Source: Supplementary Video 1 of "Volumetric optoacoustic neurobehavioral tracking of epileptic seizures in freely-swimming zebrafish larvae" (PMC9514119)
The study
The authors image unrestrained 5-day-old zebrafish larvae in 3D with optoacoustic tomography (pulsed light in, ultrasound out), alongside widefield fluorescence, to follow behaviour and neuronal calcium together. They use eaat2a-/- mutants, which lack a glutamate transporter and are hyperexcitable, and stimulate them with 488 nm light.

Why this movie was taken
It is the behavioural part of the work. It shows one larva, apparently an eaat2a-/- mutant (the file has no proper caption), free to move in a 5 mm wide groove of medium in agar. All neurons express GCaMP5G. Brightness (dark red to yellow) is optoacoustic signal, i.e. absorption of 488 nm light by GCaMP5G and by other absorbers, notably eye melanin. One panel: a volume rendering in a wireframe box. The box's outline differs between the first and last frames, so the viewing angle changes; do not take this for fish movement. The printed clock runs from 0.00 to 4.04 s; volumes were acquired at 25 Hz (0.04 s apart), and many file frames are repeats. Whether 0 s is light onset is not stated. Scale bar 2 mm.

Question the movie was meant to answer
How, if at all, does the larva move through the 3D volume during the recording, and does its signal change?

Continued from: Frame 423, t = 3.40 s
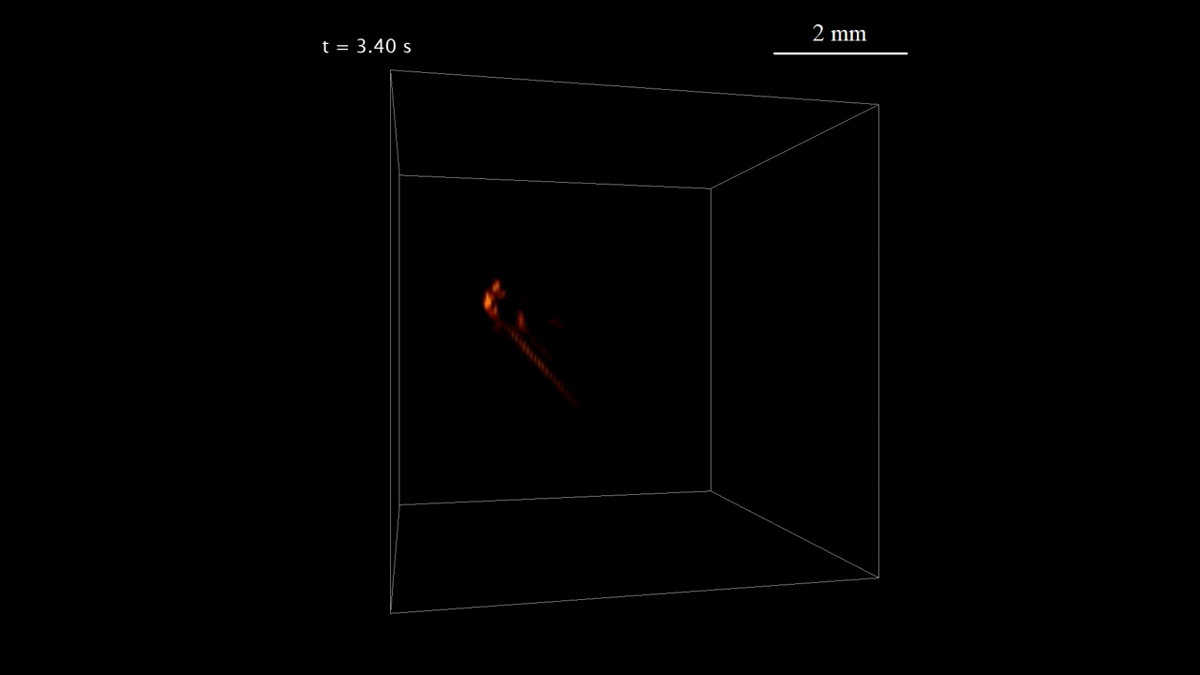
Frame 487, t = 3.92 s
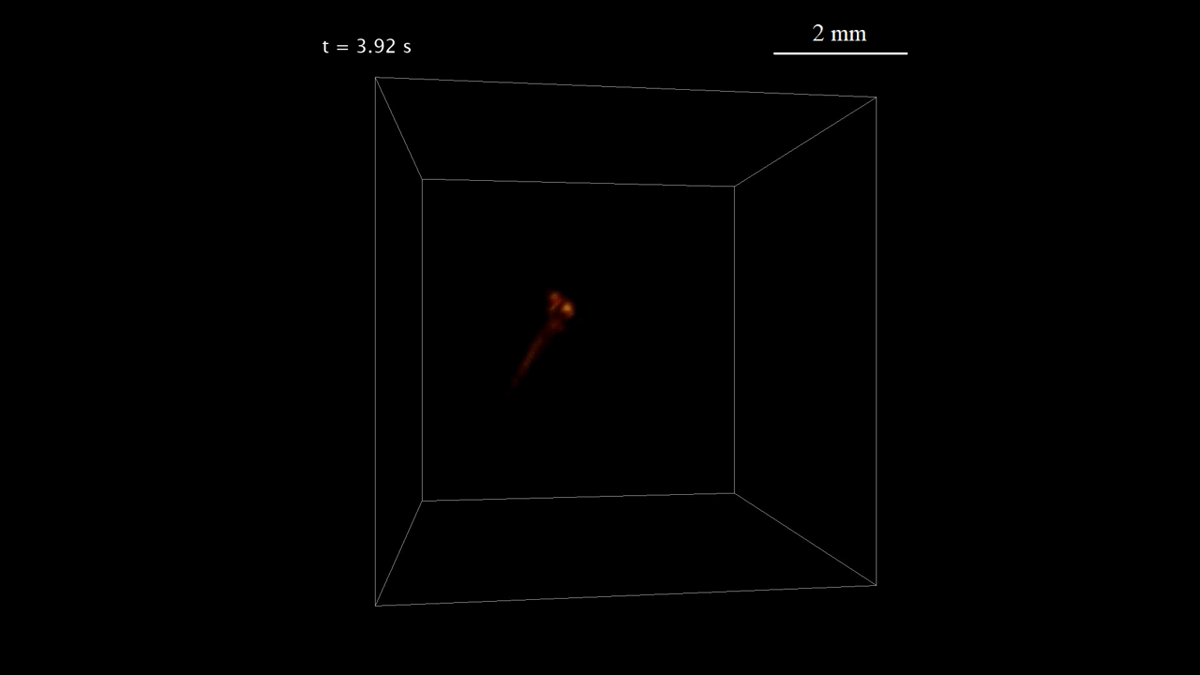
The larva makes no swim bout, so its motor circuits have now driven none for about 2.8 s. The eyes hold their height to within roughly 0.1 mm and the trunk stays straight while swinging to the other side of the head with the turning view. The two eyes and trunk return to an arrangement like that near 1.84 and 2.92 s, but not the same one: against the matching view 2 s earlier, the trunk end lies about 0.3 mm lower relative to the eyes. The body axis has therefore gone on turning slowly about a nearly fixed head, more like settling or drift than swimming. A single brief recording still cannot separate normal rest from post-seizure depression.

Midway, the absorber behind the eyes continues into a short streak running beside the longer trunk line, before both merge in projection. Abdominal pigment over yolk or gut, opposite spinal cord or dorsal pigment, would explain this pairing, but the tissues remain unproven.

The trunk sharpens, then blurs and dims as in earlier turns, and the eyes soften too, so viewing angle is likelier than a spinal calcium change.

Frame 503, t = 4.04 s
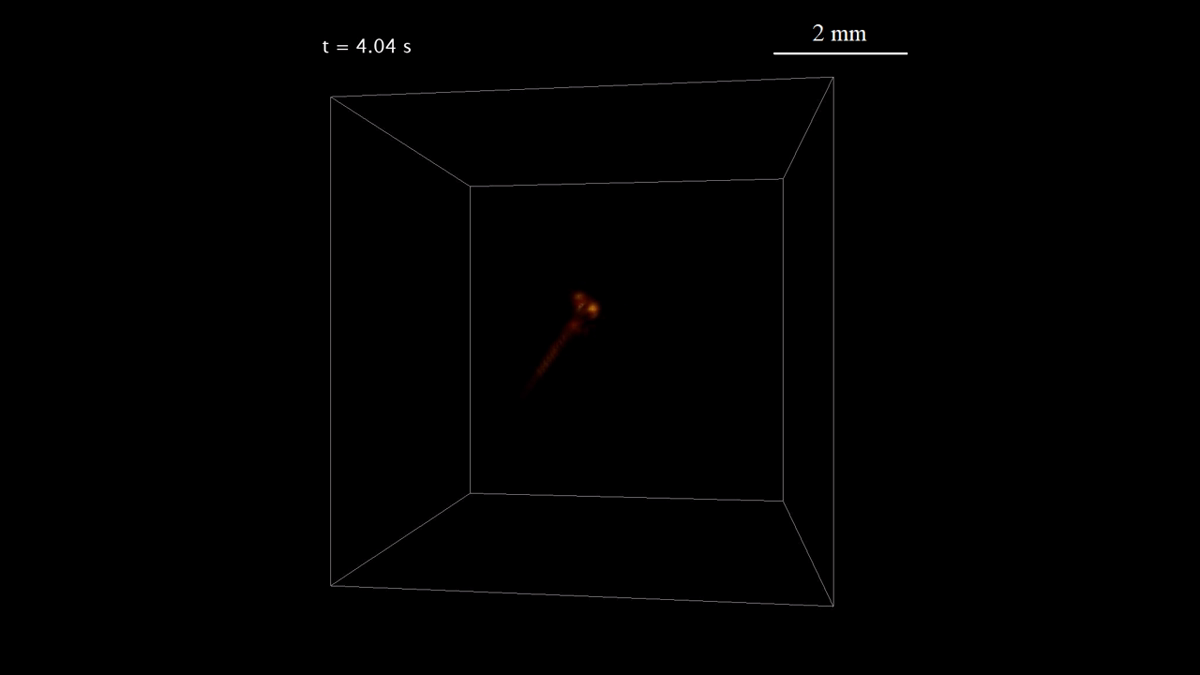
The larva makes no swim bout up to 4.04 s, so its motor circuits have driven none for about 2.9 s. The view is matched at 3.96 and 4.00 s, and there the eyes hold position and the trunk stays straight on the same line, which excludes a jerk across that step. Set against the same view at 1.96 and 2.00 s, the eyes have barely moved, yet the trunk end is about 0.3 mm lower and the trunk is steeper by about 10 degrees. The resting body has thus pivoted slowly about its head, as passive settling or drift would do.

In the later matched pair the brighter eye still brightens slightly and the faint trunk end changes a little. Eye melanin does not respond to calcium, so light or detection probably varies between volumes. Viewing angle is therefore not the only source of the small changes noted earlier, and a weak spinal calcium change could hide among them.

Overall, the larva rested, moved vigorously from about 0.40 to 1.12 s, then stopped swimming. Mutants are known to alternate long motionless periods with convulsive bursts (PMC9297858), which would fit, but so would ordinary or light-evoked bouts and rest; no calcium surge separates them.

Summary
In a zebrafish larva, brain commands recruit spinal circuits that alternate left and right muscle contraction, producing short bouts separated by rest. In other work, Eaat2a loss leaves synaptic glutamate uncleared, making this network seizure-prone, while between episodes mutants mainly lie motionless (PMC9297858). Here the larva kept a nearly straight trunk and showed no detectable bout from 0.00 to 0.36 s. By 0.44 s its trunk had curled and swung, probably through one-sided muscle drive. It then reversed its orientation and shot toward the bottom of the box at about 20 mm/s, leaving one dim spot, probably an eye, and a faint streak at 0.60 s. It came back slowly until 0.92 s, then faster from 1.00 to 1.12 s, slowing like a glide. After that it made no detectable bout, but its body was not fixed: with the head nearly stationary, the straight trunk pivoted slowly, by about 20 degrees between 1.7 and 4.1 s. That is far too slow for tail beats and fits settling or drift. Its brightest signal probably came from eye melanin, which does not report calcium. Ordinary swimming, a light-evoked response or a seizure-related burst could each explain the excursion.

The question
The movie answers this partly. The larva does move through the volume: it bends and reorients at 0.40 to 0.52 s, reaches the lower part of the box by 0.60 s, returns until 1.12 s and ends with its head about 2 mm from its start. It then makes no detectable bout, and the eyes stay within about 0.1 mm of one place to 4.04 s. The printed clock continues to 11.96 s, again without an obvious bout, while the slow pivot continues and weakens. Comparing identical views 2 s apart separates this real pivot from the turning viewpoint. Its signal also changes, nearly vanishing at 0.68 s and peaking briefly near 1.04 s. Because the eyes fade and flare too, position, posture or motion is likelier than calcium. Trunk signal roughly doubles just before the first bend, but it does so again when the resting trunk foreshortens, so no neuronal calcium surge can be identified. With one larva, unstated light onset and 0.04 s sampling, the movie cannot establish a seizure. Nor does it show post-seizure depression: in calcium imaging of mutants, global seizures lasted over a minute before a short hypoactive period (PMC9297858), longer than this file.

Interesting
First, the resting larva pivots about its head, at roughly 8 degrees per second up to 4 s, until its trunk lies at nearly the same depth along one horizontal axis of the box. Signals are sharpest along that axis, so it is probably the detector's axis; if the detector faces up, as in a related swimming set-up (PMC5537301), the fish may be settling flat, as expected of mutants that fail to inflate the swim bladder and sink when immobile (PMC9297858). I am confident of the pivot but not of gravity's direction, so head-up or belly-up postures and failed righting cannot be claimed. Side-view video of mutants and siblings, with agar contact visible, would test this.

Second, the excursion has a fast dash of about 20 mm/s, a return near 4 mm/s, then a quicker step that starts at about 13 mm/s and decays. This could be two bouts joined by weak swimming or drift, or one abnormal episode. Confidence is moderate in the sequence and low in the cause. High-speed tail video with spinal motor recordings would help.

Third, a discrete absorber lies about 0.4 to 0.5 mm behind the eyes. Yolk or gut pigment is modestly favoured over hindbrain GCaMP5G, because it lies to one side of a line that continues toward the head. Imaging pigment-free and GCaMP-negative siblings, with registered anatomy, would separate them.

